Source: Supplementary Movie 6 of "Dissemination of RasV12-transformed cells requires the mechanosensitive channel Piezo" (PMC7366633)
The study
The authors switch on oncogenic RasV12 in the intestinal stem cells and enteroblasts of the adult female Drosophila midgut, follow how these cells behave in an intact tissue, and test what the mechanosensitive channel Piezo does in them.

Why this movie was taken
It is part of the basic description of RasV12 cell behaviour, without Piezo manipulation. A dissected posterior midgut is kept alive in culture medium and filmed by confocal microscopy. Green is GFP driven together with RasV12 by the temperature-controlled esg-ts driver, so it marks the manipulated cells; the visceral muscle around the epithelium is not labelled. Single panel; each frame is a projection of a 25.5 µm stack. The movie covers 1 h 40 min, played at 5 frames per second; the frame interval is not stated, and no clock or scale bar is visible in the first and last frames. Induction was probably 2 days, as in related movies, but this is not stated here. A white arrow added by the authors marks one cell to follow.

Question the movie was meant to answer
What do RasV12-expressing cells, in particular the arrowed one, do over time in shape and in position relative to the gut?

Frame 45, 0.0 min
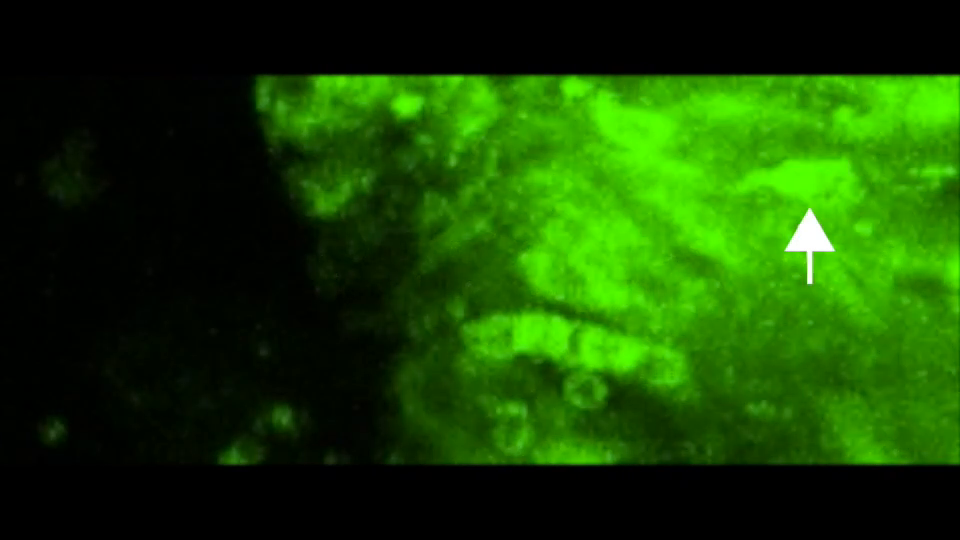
The adult fly midgut is a one-layered epithelial tube of absorptive enterocytes and hormone-secreting enteroendocrine cells. Small stem cells and enteroblasts lie at its base, against the basement membrane and visceral muscle. Normally, stem cells divide as replacements are needed, and enteroblasts mostly become enterocytes while staying inside this wall. Here, warming inactivates Gal80, letting esg-driven Gal4 express RasV12 and GFP together. RasV12 stays GTP-bound, so growth signalling persists without upstream cues; it can also remodel actin and adhesion. The movie asks whether these cells merely crowd the epithelium or also change shape and leave their place.

GFP-positive cells already crowd much of the gut, which fits RasV12-driven expansion, though some haze is probably out-of-focus cells and one frame cannot show growth. The arrowed cell is elongated, roughly perpendicular to the gut's dark outer margin, and tapers toward that margin. In the authors' control guts without RasV12 (Supplementary Movie 2), most elongated GFP-positive cells also lie across the tube. Elongation alone is therefore not a RasV12 effect or a sign of migration, and the margin here is probably the tube's flank rather than a cut end. Elsewhere, rounded cells pack into a short row, possibly siblings, with a ring-like cell beside it whose dark centre is probably the nucleus. A few GFP-positive bodies lie beyond the margin and could be escaped cells, shed vesicles or dissection debris. The projection flattens depth and the muscle is unlabelled, so crossing of the wall cannot yet be judged.

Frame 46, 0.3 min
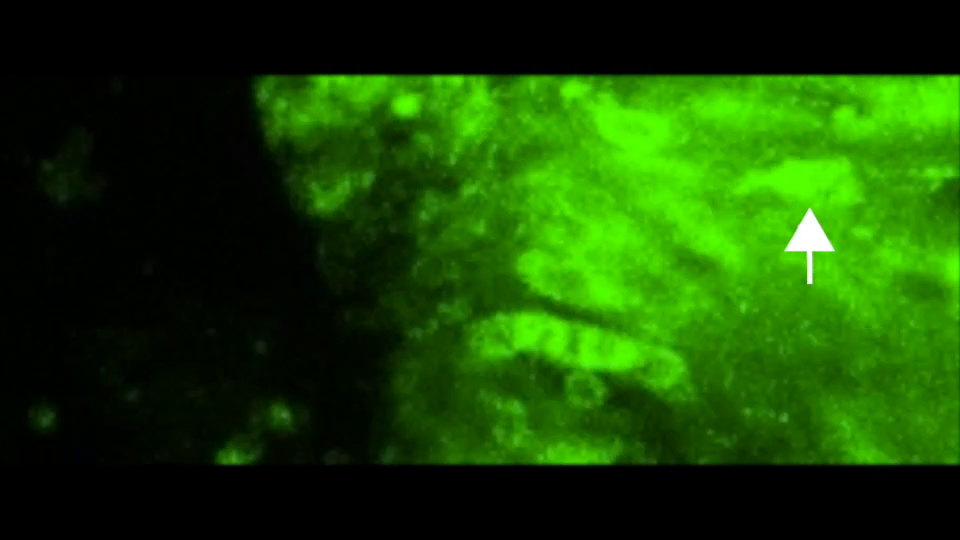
The RasV12 cells mostly hold their places over this short step, and the arrowed cell has not migrated. It stays elongated, with its tapered end pointing the same way and only slight changes in outline. That persistence favours a real polarised shape over a momentary deformation, but does not show that the taper is an active protrusion.

The cells in the row remain packed side by side, so they are probably still adhering to one another. The gaps between them look less sharp, and the ring-like cells beside them are fainter; a small shift in tissue depth could explain both, so I would not infer fusion or division.

Outside the apparent gut edge, the GFP-positive body farthest from the tissue has moved more than its neighbours. This independent displacement suggests it is loosely held or free, and drift in the medium is as plausible as crawling. No cell is seen leaving the gut here.

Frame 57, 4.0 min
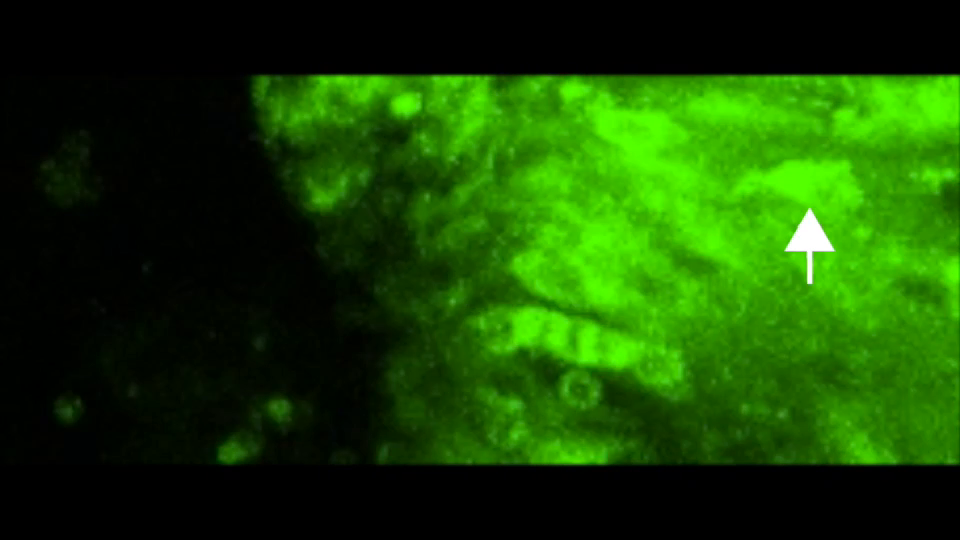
The RasV12 cells show no migration yet, and the clearest change looks passive. Between one recorded image and the next, about 2 minutes apart, the row of cells, the ring-like cell beside it and the nearby bodies outside the gut shift slightly in the same direction. A small shared shift fits the tissue flexing or settling better than cells crawling separately. Because the movie repeats each recorded image for several frames, the stillness before and after it says nothing about how sudden the shift was, so a muscle twitch cannot be inferred.

The dark gaps within the row are sharper again, which supports a depth change over fusion and shows that the cells remain distinct neighbours. The ring-like cell now shows a bright spot inside its dark centre. That could be cytoplasm over a nucleus or material in a vacuole, so my earlier nuclear reading is less secure.

The arrowed cell keeps its place and its taper, with only slight outline changes, so its polarity outlasts the tissue shift. The outermost free body jumps toward the gut between the same two images, favouring drift over crawling.

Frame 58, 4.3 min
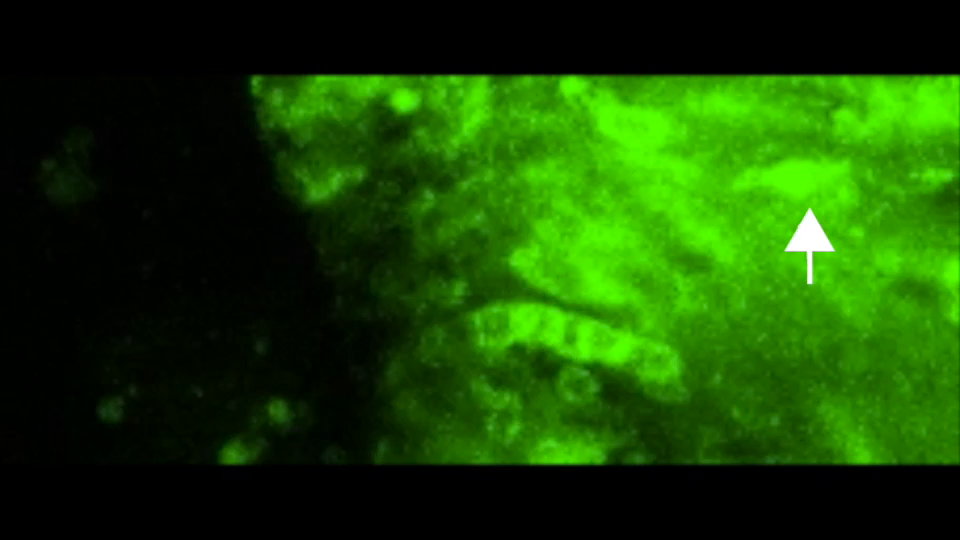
The RasV12 cells still show no clear migration; the tissue flexes slightly again. The packed row, the ring-like cell and the tapered edge of the cell mass across the dark cleft all shift a little in the same direction, while the nearest bodies outside the gut stay put. This local movement fits gentle bending of the wall, probably by visceral muscle, better than whole-sample drift or several cells crawling together.

The end cells of the row now show darker interiors with brighter rims, while the ring-like cell looks blurrier and its central spot is no longer distinct. A small depth change probably explains both, so I would not read them as division or death, and the spot remains unidentified.

The arrowed cell keeps its position and taper but looks slimmer, with its broad side less filled. That could be contraction, but one step cannot separate it from a changed depth. The outermost free body again jumps toward the gut, still consistent with drift.

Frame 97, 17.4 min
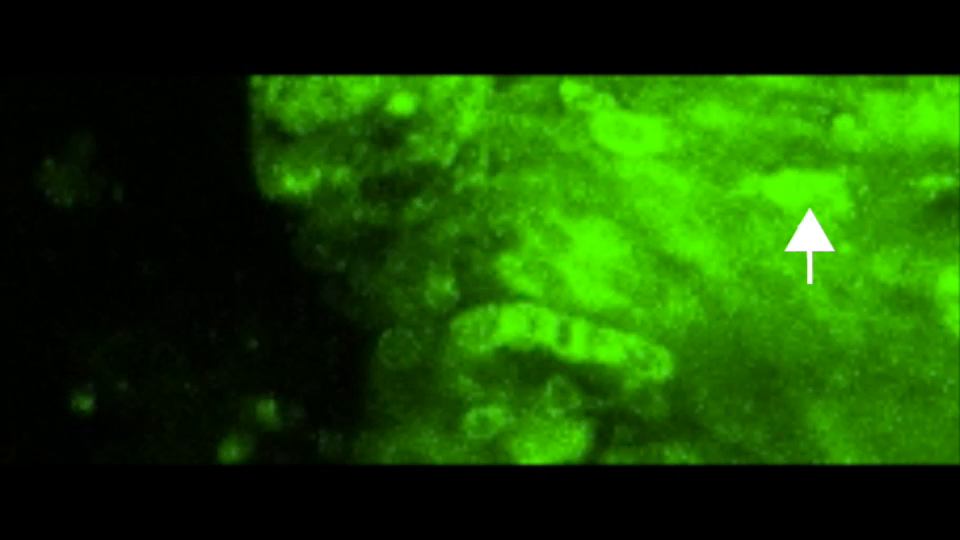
The gut wall is slowly deforming and carrying its RasV12 cells along, rather than releasing them. Over about 13 minutes, the packed row slides gradually toward the gut's outer margin, its leading end moving more than its rear, and the lobe across the cleft swings the same way. The creep builds up from small shifts in most recorded images, which suggests relaxation or bending of the dissected tube, perhaps with some muscle tone. The row stays joined and lengthens slightly, from stretching or its end cell coming into view; its dark gaps persist.

The arrowed cell also drifts slightly, but nearby cells move in the same direction, so this is not clear migration. It becomes thicker, while its total length hardly changes, so its earlier slimming was not a lasting contraction; changing depth could contribute.

A faint, smooth ring-like body becomes visible beside the row's leading end, probably brought into view by the deformation. It could be a cell or a large vesicle: the authors' other movies of this genotype show vesicles forming from blebs. The outermost free body jumps back and forth, again fitting passive drift.

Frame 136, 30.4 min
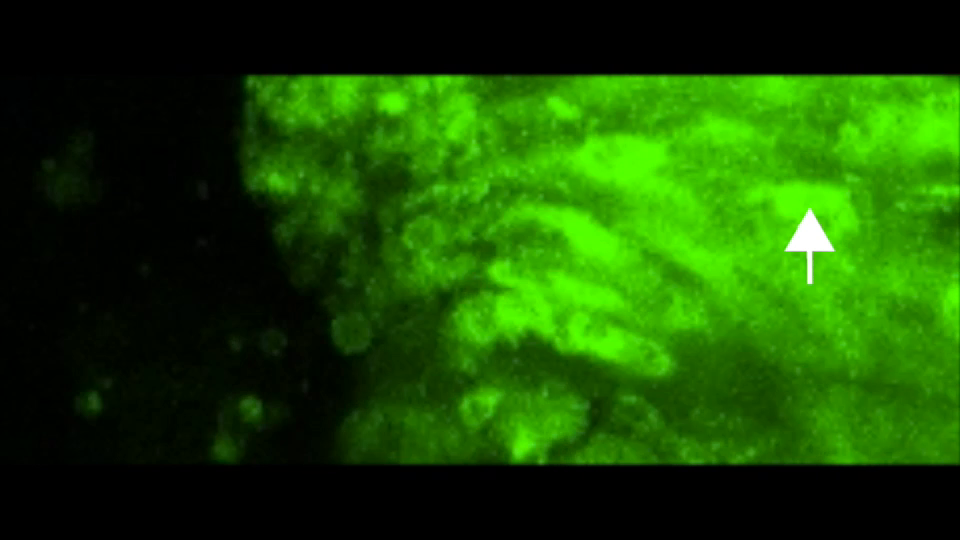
The RasV12 tissue keeps bending gradually, with no sudden event. The large GFP-positive cell shifts a little in each recorded image and the arrowed cell moves the same way by less, while a curved, elongated GFP-positive structure sharpens within the crowded area. Relaxation, muscle tension or slow turning of the dissected wall probably explains this better than coordinated crawling. The arrowed cell keeps its taper but is slightly shorter end to end, by less than a tenth, the kind of change slow retraction or tilting could produce.

The faint ring-like body beside the row behaves differently. It moves progressively outward, while the row's rear stays almost in place, and it advances about one and a half times as far as the tissue edge just beside it, until it sits at the apparent margin. My earlier explanation, that deformation merely exposed it, is therefore incomplete. It may be a loosening cell or a vesicle pushed outward; basal crossing cannot be judged.

The row's smooth outline breaks up and its gaps blur, but tilting could produce this without separation.

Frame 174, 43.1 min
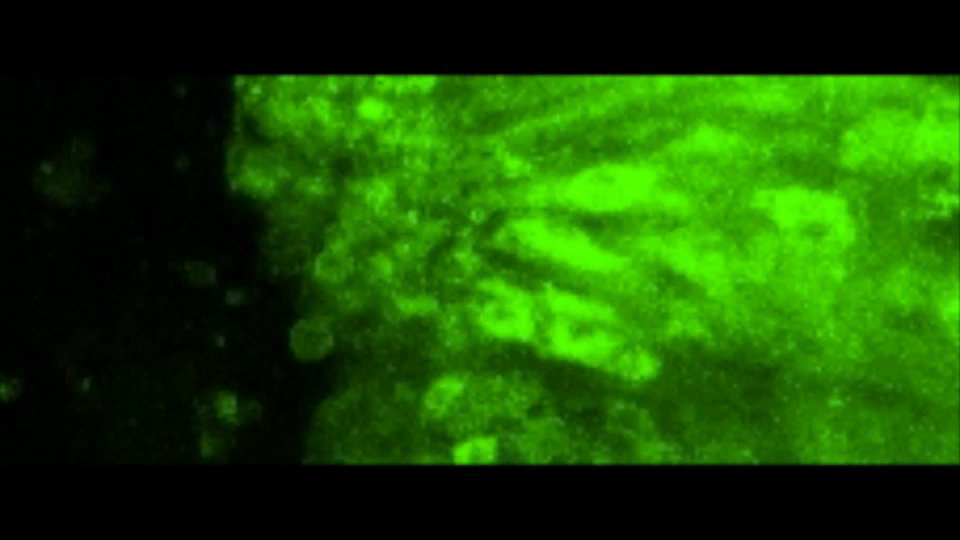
The gut margin is creeping outward while the RasV12 cells deeper in draw closer together, so the tissue is still deforming rather than releasing migrating cells. The lobe across the cleft slides outward as a unit, and the granular region ahead of the row spreads, while the row's rear moves less. Muscle squeezing or relaxation of the dissected tube probably drives this.

The ring-like body at the edge continues outward, only slightly ahead of the adjacent lobe. That weakens my earlier suggestion that it was leaving on its own.

The large GFP-positive cell shifts gradually toward its curved neighbour, and both now look like tapered spindles, as stretching or intrinsic polarity could produce. The row again resolves into cells with dark interiors, so its earlier blurring was not fusion.

The arrowed cell, no longer marked, stays nearly in place but continues to shorten; its taper is reduced and its body looks broader, with a dark patch inside, probably a nucleus or vacuole. Gradual retraction or rotation in depth could do this. The arrow previously hid part of it, so the widening is less certain than the shortening.

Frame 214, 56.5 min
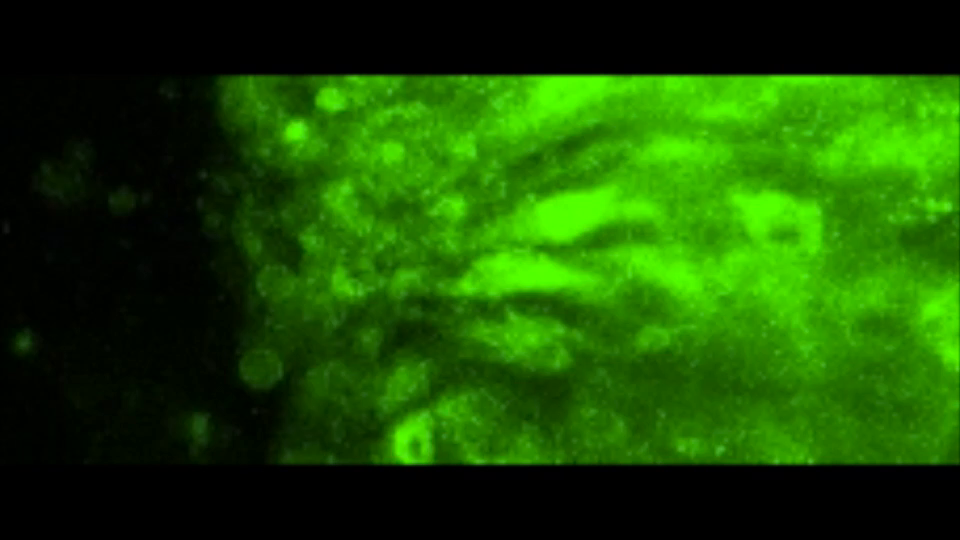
The gut tissue keeps creeping toward its outer margin, shearing as it goes, and the RasV12 cells are mostly carried along. The large GFP-positive cell and its curved neighbour slide gradually and stay tapered, while a dark cleft widens beside the row, suggesting uneven tension or folding.

The arrowed cell drifts slowly for most of the interval, then shifts much farther in the last recorded image. The tissue around and behind it jumps by nearly the same amount while the margin ahead hardly moves, so this is a passive surge of the deeper tissue. The cell has also become shorter and blockier, losing much of its taper, and its dark interior is clearer, consistent with a nucleus or vacuole. It has therefore been slowly compacting rather than extending.

The row abruptly loses its leading ring-like cell from view, partly recovers, then dims and shortens while nearby cells stay bright. Tilting out of the imaged depth explains this better than bleaching, though loss of cells cannot be excluded.

Two small rounded GFP-positive bodies farther along the same margin move outward faster than the edge, accelerating late, and one becomes visible only partway through. They may be loosely attached, but remain within the apparent gut outline.

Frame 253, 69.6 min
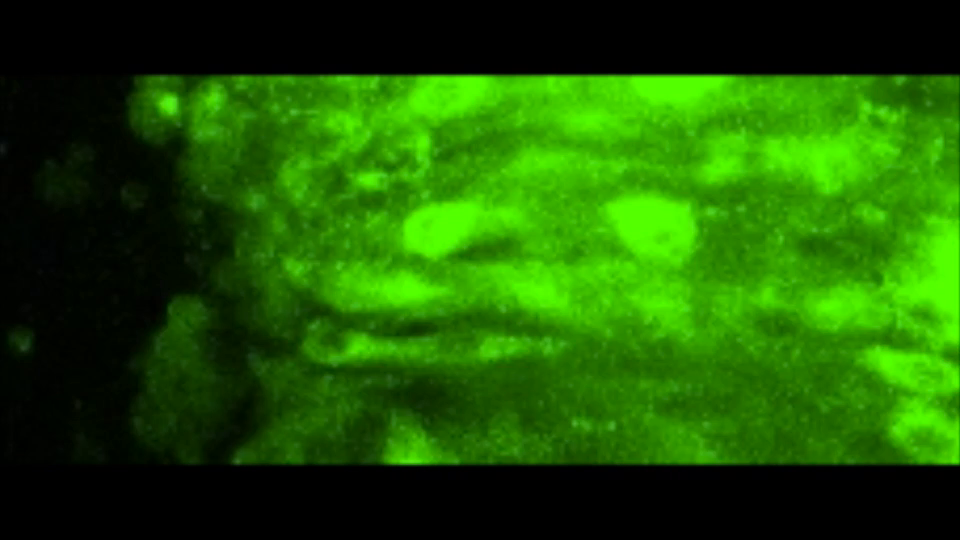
The gut is now sliding strongly toward its margin and carrying its RasV12 cells along, so this is still mostly tissue movement. The slide is fastest at the start, about a quarter of the arrowed cell's length per recorded image, and has slowed to less than half that in the tissue behind the cell by the end. A release of tension, muscle activity or rolling of the tube could produce such a surge. The arrowed cell, the large GFP-positive cell and its curved neighbour travel similar distances, while the free bodies outside stay put, so the tissue moves and not the whole sample. The two small rounded bodies at the margin keep pace, which weakens any idea that they migrate independently, although they now bulge outward.

Within this shared motion, cells change outline. The large cell becomes blunt and rounded at its leading end and keeps a trailing tail. The arrowed cell first shortens further, to about two thirds of its initial length, then starts to lengthen and thicken as its dark interior fills in. Rounding followed by renewed extension could do this, as could rotation in depth.

The granular row gives way to a long, thin strand with a ring-like tip. Tissue turning probably reveals elongated cells here, but true stretching cannot be excluded.

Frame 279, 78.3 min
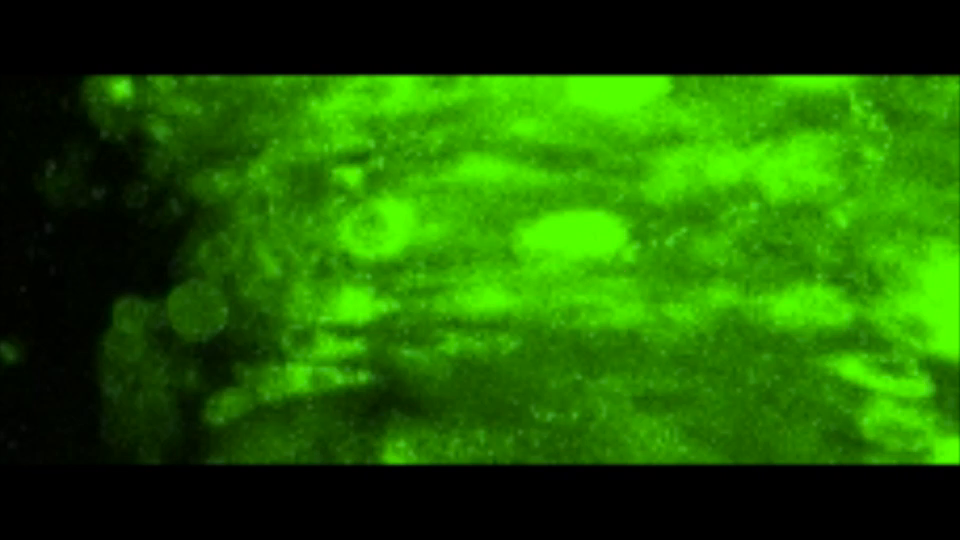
The arrowed cell, which the authors mark again here, elongates and travels toward the gut margin, in the same direction as its long axis. It changes from a blunt wedge into a narrower, longer lens, first with a pointed front and then more evenly tapered, so its earlier compaction is now reversed. It moves farther than the large GFP-positive cell ahead of it, and roughly twice as far as many cells flanking it. This is the best hint so far of active migration, with RasV12-driven actin remodelling a possible cause. However, the movement coincides with tissue creep, and shear between layers could carry and stretch the cell without crawling.

The large cell does the opposite: its tail shortens, it passes through an angular shape, and it rounds into a ring with a dark interior, probably a nucleus or vacuole, through rounding up or rotation.

The thin strand breaks into short pieces while another strand appears beside it, favouring turning tissue over true stretching. A faint, smooth round body suddenly appears just outside the margin. It could be a shed cell or a large vesicle, such as the authors' other movies show forming from RasV12 blebs, but no exit through the wall is seen.

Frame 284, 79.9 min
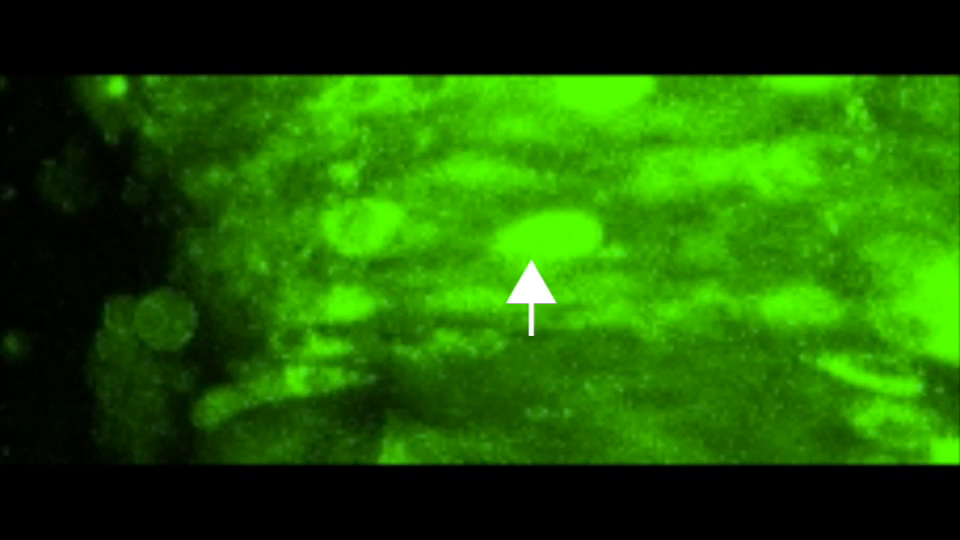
The arrowed RasV12 cell again moves farther toward the gut margin than its neighbours, at least twice as far as many of the cells flanking it, and it gains on the ring-like large cell ahead. Its length barely changes, but its front becomes more pointed and its rear blunter. A polarised cell crawling toward the margin would look like this, but the whole tissue moves the same way, so sliding between layers could still carry it.

The ring-like cell becomes more oval and its dark centre less distinct, probably through tilting or a depth change. The faint round body moves outward even faster and comes to lie against the lobe at the margin, suggesting it is loosely held; it could be a shed cell or a large vesicle.

All this happens between two recorded images about 2 minutes apart, each repeated for several movie frames. The cell therefore covers about a quarter of its length in 2 minutes, and the stillness afterward is not a pause.

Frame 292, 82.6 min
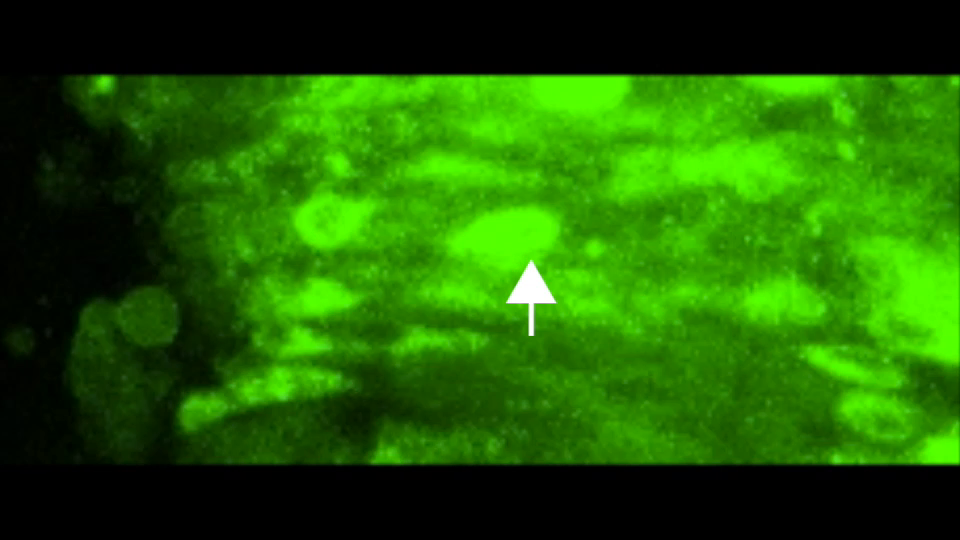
The arrowed RasV12 cell keeps advancing toward the gut margin over two recorded images, about 4 minutes. It covers roughly twice the distance of most flanking cells, some 40% of its own length, and closes further on the ring-like cell ahead. A small GFP-positive body just behind it moves less, so their gap widens. This local reference strengthens the case for movement relative to neighbours and probable crawling, though shear between depths merged by the projection remains possible. The cell's front and rear advance almost equally, so it translocates with little stretching while its long axis tilts slightly.

The ring-like cell becomes a teardrop with a rounded front and trailing tail, so its earlier rounding was not a lasting loss of polarity; rotation could contribute.

The faint round body now travels with its adjacent lobe, suggesting attachment or shared drift rather than independent escape. The outermost free body moves the opposite way, so whole-sample displacement alone cannot explain the motion.

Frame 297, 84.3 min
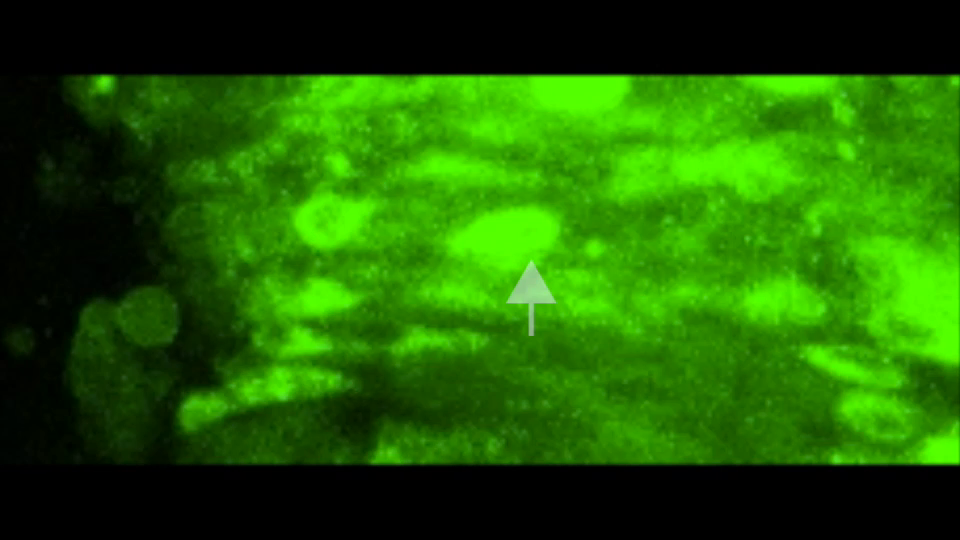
The RasV12 cells and the surrounding gut show no change here. The arrowed cell, the teardrop cell ahead of it, the small body behind it and even the drifting bodies outside the tissue all keep exactly the same outlines and positions, and only the authors' arrow fades. Free bodies that have moved at almost every recorded step would not stop together with the tissue, so this is one recorded image repeated, rather than a pause in migration or a relaxed muscle.

The interval therefore neither supports nor weakens probable crawling by the arrowed cell. The view does show the state it has reached: still inside the apparent gut outline, lens-shaped, with its narrower end toward the margin and a broad, rounded rear. That fits a polarised cell moving across the gut wall toward its flank, but shape alone cannot exclude passive shear, and nothing here shows it crossing the wall.

